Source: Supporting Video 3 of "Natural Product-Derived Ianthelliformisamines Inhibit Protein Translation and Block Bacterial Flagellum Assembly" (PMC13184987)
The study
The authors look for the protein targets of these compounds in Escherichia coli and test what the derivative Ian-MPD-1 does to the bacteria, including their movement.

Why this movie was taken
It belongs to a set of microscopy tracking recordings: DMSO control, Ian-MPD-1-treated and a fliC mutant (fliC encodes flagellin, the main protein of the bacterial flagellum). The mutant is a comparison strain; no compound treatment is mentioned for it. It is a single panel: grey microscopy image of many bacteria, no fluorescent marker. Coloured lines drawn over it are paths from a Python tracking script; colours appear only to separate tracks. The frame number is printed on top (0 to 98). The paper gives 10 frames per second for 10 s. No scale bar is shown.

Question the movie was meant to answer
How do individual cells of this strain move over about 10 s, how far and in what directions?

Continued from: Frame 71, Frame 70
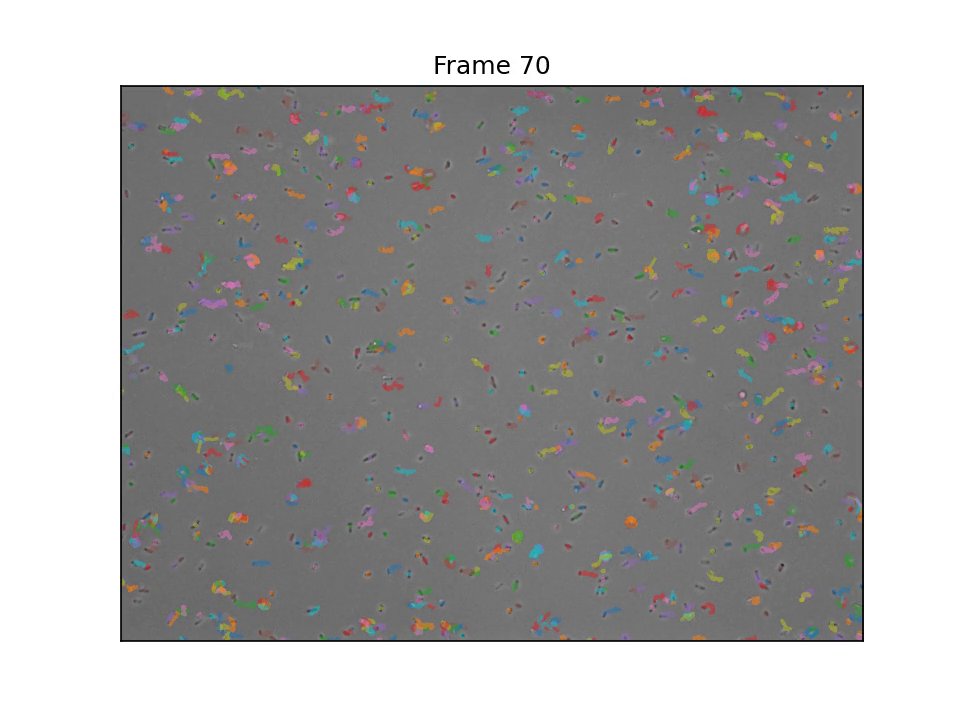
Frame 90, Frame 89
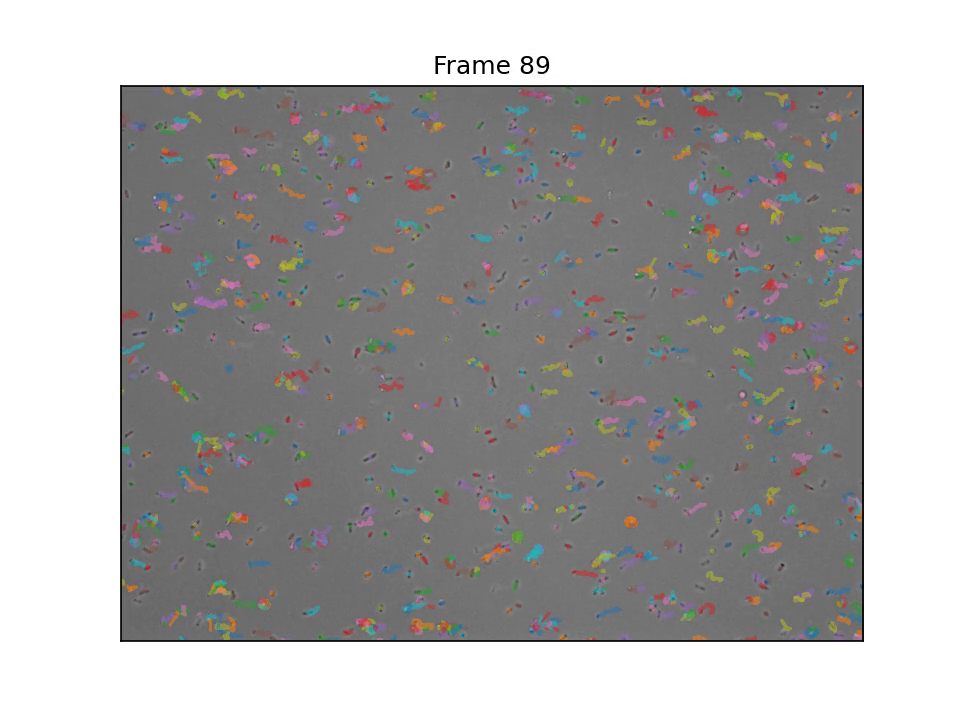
The cells still do not swim: by 8.9 s the held rods, including several V-shaped pairs, keep their places, while loose cells have been carried farther the same way. About three quarters of the elongated tracks now lie close to sideways, and about 95% of them have grown toward the same side.

Net distance says more than shape. Runs and tumbles would typically leave a wild-type cell tens of micrometres, up to about 100, from its start after 9 s. The drifting cells have moved about two body lengths, at roughly a fifth of a body length per second, or about half a micrometre per second if bodies are 2–3 µm long. Across the flow, where only thermal motion acts, loose rods spread by only about half a body length. Drift, not diffusion, therefore accounts for most of the longest tracks.

Nearly half of the sharp rods have hardly moved, so attachment adds to the stillness. The short rod that left its V-shaped neighbour keeps receding downstream. Missing filaments would explain the absence of runs, but stalled motors would look the same.

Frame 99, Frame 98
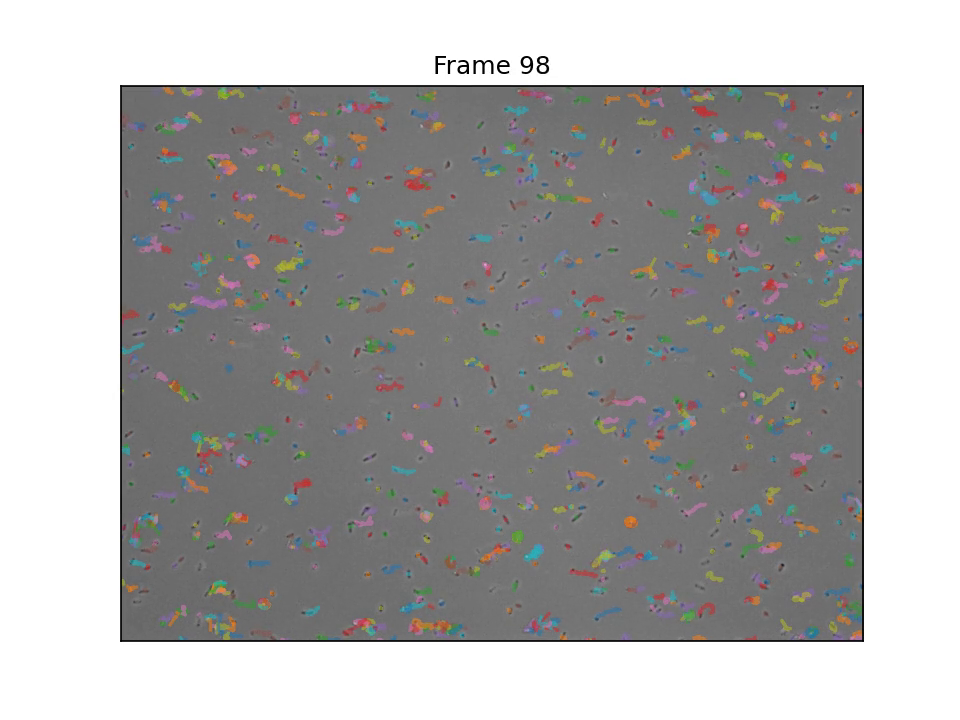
The cells end the recording, at 9.8 s, without having swum. Over the last 0.9 s the loose ones continue their slow drift, and the held ones keep their places.

To answer the movie's question, the population splits in two. Nearly half of the isolated sharp rods finish within half a body length of where they began, probably held by the glass. Many loose cells end about two body lengths away, almost all toward the same side of the field, at about a fifth of a body length per second. The shared direction, independent of each rod's heading, marks this as liquid flow; thermal wander adds about half a body length across it and keeps turning the rods.

Such uniform loss of runs fits a *fliC* mutant, whose motors lack a propeller. In the first recording of the set, which looks like the untreated control, many cells run at several body lengths per second, and in the second a minority do; I find none here. That supports this file being the mutant, though stalled motors could look identical; staining filaments or watching tethered cells rotate would separate the two.

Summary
*E. coli* normally swims when the proton motive force turns its flagellar motors, each rotating a long filament built from FliC. Bundled filaments push the cell; a cell lacking them has no propeller, and drag stops it almost instantly. In this movie, probably the *fliC* mutant, I saw no cell swim during 9.8 s. Through 0.9 s nearly all cells stayed in place, although wild-type runs would typically cover 18–27 µm; some rods turned by thermal motion, and an upright one tipped over. From about 1–2 s, loose cells could be seen drifting toward the same side of the field at about a fifth of a body length per second, whatever way each rod pointed, which marks slow liquid flow rather than propulsion. Nearly half of the isolated sharp rods stayed within half a body length of their start, probably held by the glass. Missing filaments explain the absence of runs well, but stalled motors would look the same, and stillness says nothing about viability.

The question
Cells end either close to where they started, often within half a body length, or about two body lengths away, with some tracks longer. By the end about three quarters of the elongated tracks lie close to sideways, and about 95% have grown toward the same side. Across that direction loose rods wander only about half a body length, as thermal motion would give. Frames 0 and 98 show both the held rods and the displaced ones, frames 3 and 9 the absence of early runs, and frames 22, 54 and 98 the growing strips. The kymograph shows no steep streaks, but its line runs across the drift and so cannot reveal it. In the companion recordings, the first has many runs of several body lengths per second and the second some; this one has none, which supports the mutant assignment. Distances in micrometres remain approximate without a scale bar, some tracks restart, and the movie cannot identify the cause or confirm the strain.

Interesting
Cells differ in mobility: some rods barely move or pivot about one spot while others drift past them. Fimbriae, which mediate adhesion to abiotic surfaces (PMC7696039), or other adhesins may hold some cells without flagella. I am confident of the difference, unsure of its cause. Compare displacement over time on passivated glass, with mannose or in a *fimH* mutant.

The loose cells drift together. A speed or path length taken from these tracks would count that drift, and outline wander around pale, stationary cells, as movement, so a mutant baseline would be too high unless the shared motion is subtracted. I am confident of the direction, and fairly sure that flow causes it. Beads or killed cells in a sealed chamber would test this.

Touching and V-shaped neighbours do not all stay together. Several persist, but in one V-shaped pair the shorter rod swings within 0.3 s, passes its partner and by 7.0 s is drifting away. The persistent ones may be sisters still joined after division, or neighbours stuck together or to the glass; that is a guess. Membrane and septal labels, with time-lapse over a division cycle, would test it.

